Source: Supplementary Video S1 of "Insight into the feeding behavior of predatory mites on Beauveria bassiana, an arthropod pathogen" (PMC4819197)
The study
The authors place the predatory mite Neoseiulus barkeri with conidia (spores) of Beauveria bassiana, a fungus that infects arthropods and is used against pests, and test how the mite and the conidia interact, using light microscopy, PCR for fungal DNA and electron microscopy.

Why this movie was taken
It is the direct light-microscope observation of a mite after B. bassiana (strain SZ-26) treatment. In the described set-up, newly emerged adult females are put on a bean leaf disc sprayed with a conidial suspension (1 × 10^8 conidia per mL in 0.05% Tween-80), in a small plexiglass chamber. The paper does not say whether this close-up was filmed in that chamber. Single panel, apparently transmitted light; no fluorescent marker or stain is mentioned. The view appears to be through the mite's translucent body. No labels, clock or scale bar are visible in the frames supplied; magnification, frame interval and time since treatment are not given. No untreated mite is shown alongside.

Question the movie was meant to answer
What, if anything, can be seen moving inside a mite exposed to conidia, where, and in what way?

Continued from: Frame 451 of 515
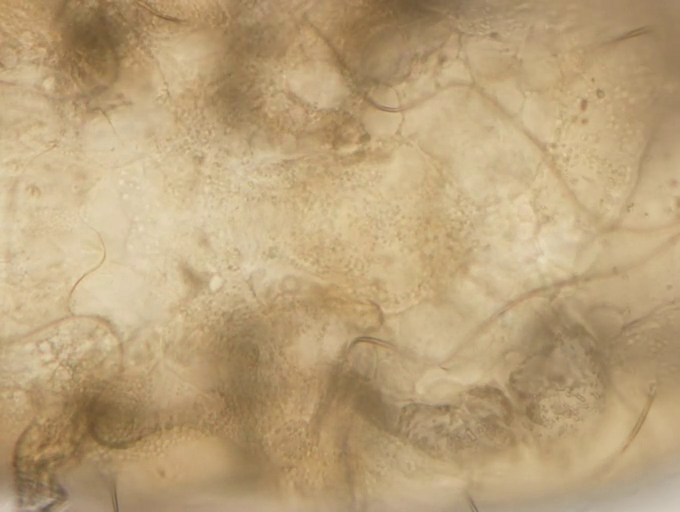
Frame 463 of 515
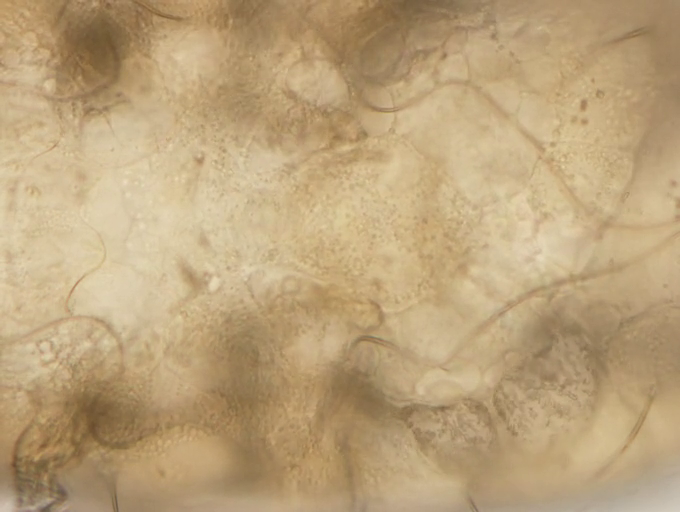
The flank sac's squeeze now travels: the pinched site creeps toward the leg bases and the bulge in the outer wall moves the same way, while the neighbouring ridge and seta keep their places. The lobe nearer the leg bases becomes shorter and more compact, and its grains are pushed toward the leg bases; the farther lobe widens into the space the waist has left. A contraction passing along gut-wall or tubule muscle would do exactly this, so a peristaltic wave fits better than segmentation at a fixed site. It could push paste ahead toward the leg bases or, if the lumen is not fully closed, let some slip back into the farther lobe; I cannot follow grains across the gap.

In the farther lobe, the short dark grains spread into a looser, speckled mass with a scalloped edge, as expected if its wall is relaxing. Sharper vesicle rims near the opposite leg bases show that focus also changed, so part of the lobes' apparent size change may be optical. No grains visibly spill.

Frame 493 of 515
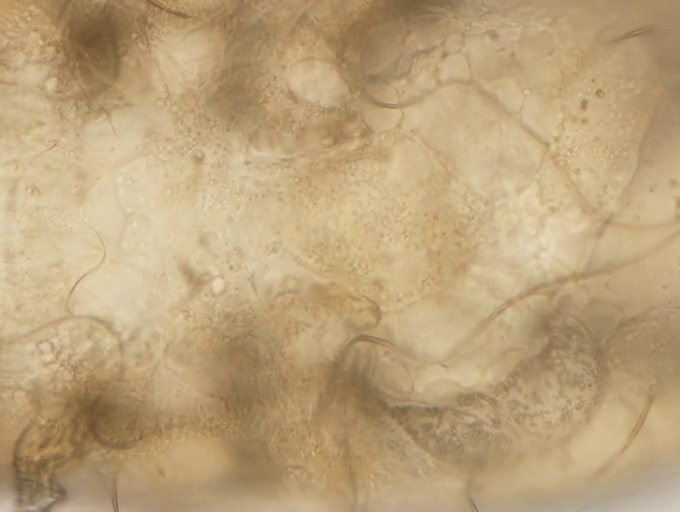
The flank sac's wave finishes its run and the sac relaxes. The outer bulge moves on to the leg-base end by about frame 470, and over the same frames the gap between the lobes closes, leaving a continuous crescent that persists. This completes a peristaltic wave from the far end to the leg bases, while the ridge and seta beside it stay nearly still.

The contents then recoil. Grains in the farther lobe and the middle slide back away from the leg bases, and later in the interval the pattern of grains, folds and pale ovals is almost the same as before the squeeze. Freely stirred fluid would not return to its old arrangement. The material is therefore probably a stiff paste, or partly belongs to the wall, and this wave leaves little visible mixing or net transport behind. Finer or faster-moving fluid could still pass unseen.

Late in the interval, small rounded grains stand out among pale streaks in the farther lobe, where short rods showed before. Focus may contribute, and my argument from rod shape against conidia weakens, but roundness does not identify them either. No grains visibly spill, and the central droplets show only slight movement.

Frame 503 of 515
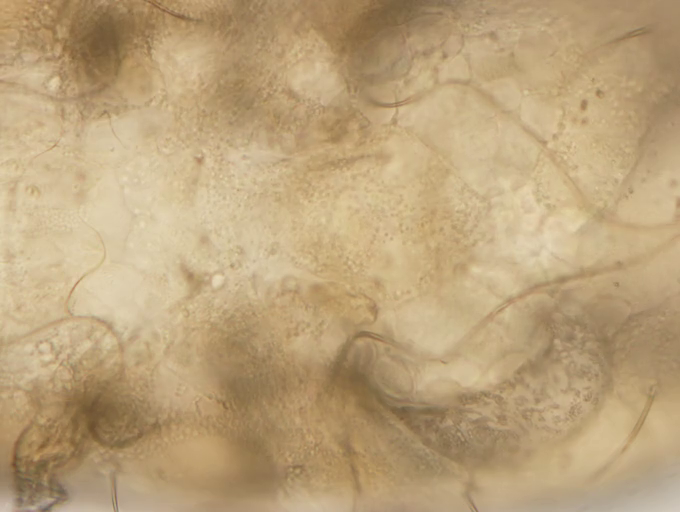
The flank sac stays relaxed after its squeeze: the two lobes remain joined in one crescent, and neither a waist nor a travelling bulge forms. The packed contents drift slightly away from the leg bases as one body, keeping their pattern, so the sac is probably still settling as its muscle relaxes. The seta beside it does not move. Over the same frames the nearby ridge and a clear, rounded vesicle beneath its bend sharpen, while vesicle rims near the opposite leg bases fade in place. A shift in focal level therefore explains much of the change in the grains' appearance.

The grains look rounded, then short and dark again, within one resting sac, so their apparent shape depends partly on focus and is a poor guide to whether they are conidia. The central droplets slip a little deeper into the tissue, a small movement beside their earlier pulls. No grains visibly leave the sac.

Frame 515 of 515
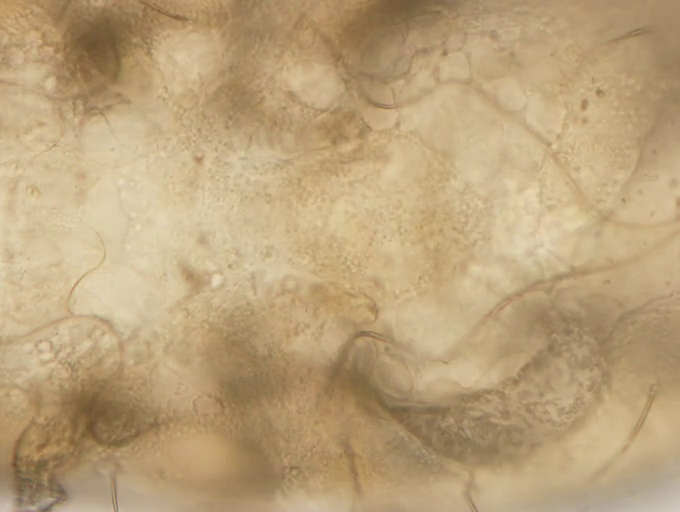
The flank sac ends the movie at rest. Its contents slip one more small step away from the leg bases just after the start of the interval, then hold, and the crescent stays continuous with no new waist. Vesicle rims near the opposite leg bases sharpen in place, so focus explains much of the change in its beaded rim and winding streaks. One speck beyond the sac hovers with slight jitter, as in still fluid. The central droplets hardly move.

Across the movie, the sac is moved in three ways: brief rhythmic lurches, a standing squeeze, and waves that ran once away from the leg bases and twice toward them. The grains largely slid back each time, so I saw no clear lasting one-way transport, and no spill into the haemolymph, germination or hyphae. The waves make wall muscle likely, but they do not settle whether the organ is a midgut sac or a granule-filled Malpighian tubule. Without a stain or an untreated mite, this motion cannot show that the grains are conidia.

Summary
The mite's organs lie in an open, haemolymph-filled cavity. A particle-packed sac along one flank is probably a midgut caecum or a Malpighian tubule. It first makes three quick lurches toward the leg bases (63–65, 77–79, 91–93), each followed by a slide back. A wave of bulging wall then runs away from the leg bases (about 118–148), followed by a standing squeeze that deepens and fills out by 183. After a long rest, two waves run the other way, toward the leg bases: a shallow one (about 343–375) and a strong one that parts the mass into two lobes (about 433–470). Fixed landmarks such as the seta beside the sac barely move, so these are local contractions. After the last wave the grains slide back, and by 487–495 their pattern is nearly what it was before. The sac rests to 515.

In the central tissue, bright droplets move as a group beside a fixed seta: toward it (50–101 and 172–183), deeper into the tissue (101–149, 195–213, 360–368, 384–397) and back, in part or fully (by 235, 375 and 418). Muscle probably tugs that tissue. I saw no spill from the sac, hyphae or germination.

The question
The movie answers partly. What moves most clearly is the packed content of the flank sac, carried back and forth along its length by lurches and by waves in both directions. Single grains could not be followed through the pinch. The pattern's return after the last wave suggests little lasting transport or mixing, at least of the visible grains. Central droplets move with their tissue. Specks beyond the sac drift slowly at one time (185–213) and hover at others (217–239, 385–409, 503–515), perhaps outside the body.

The movie does not show that any of these particles are conidia. It is plausible: this mite takes up conidial suspension, and strain SZ-26 was not seen to penetrate its cuticle (PMC3891770), while fungal cells have been found in the gut caeca of another phytoseiid (PMC7359143). Food and guanine fit too, and grain shape changes with focus. With no stain, scale, clock or untreated mite, neither identity, speed nor an effect of the fungus can be judged.

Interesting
1. The sac's waves run in both directions. I am fairly sure of the directions and unsure of the organ. Tick midgut has muscle that contracts peristaltically (PMC11091117), so alternating waves could shuttle gut contents, but a contractile tubule is possible. Phalloidin staining of muscle, dyed prey to mark the gut lumen, and polarised light for guanine would help separate these.

2. The three lurches come about 14 frames apart and move the whole mass, rim included. This could be a rhythmic twitch of a muscle attached to the sac. I am confident of the motion, less so of its source. Recording at known frame rate, in treated and untreated mites, would show whether it is normal.

3. The central tissue is sometimes pulled while the sac rests (195–213, 384–397) and sometimes as it contracts or relaxes (172–183, 360–368). Gut regions might contract independently, or shared body muscle might tug both. My confidence in any link is low; timed, fixed-focus recordings of both regions would test it.

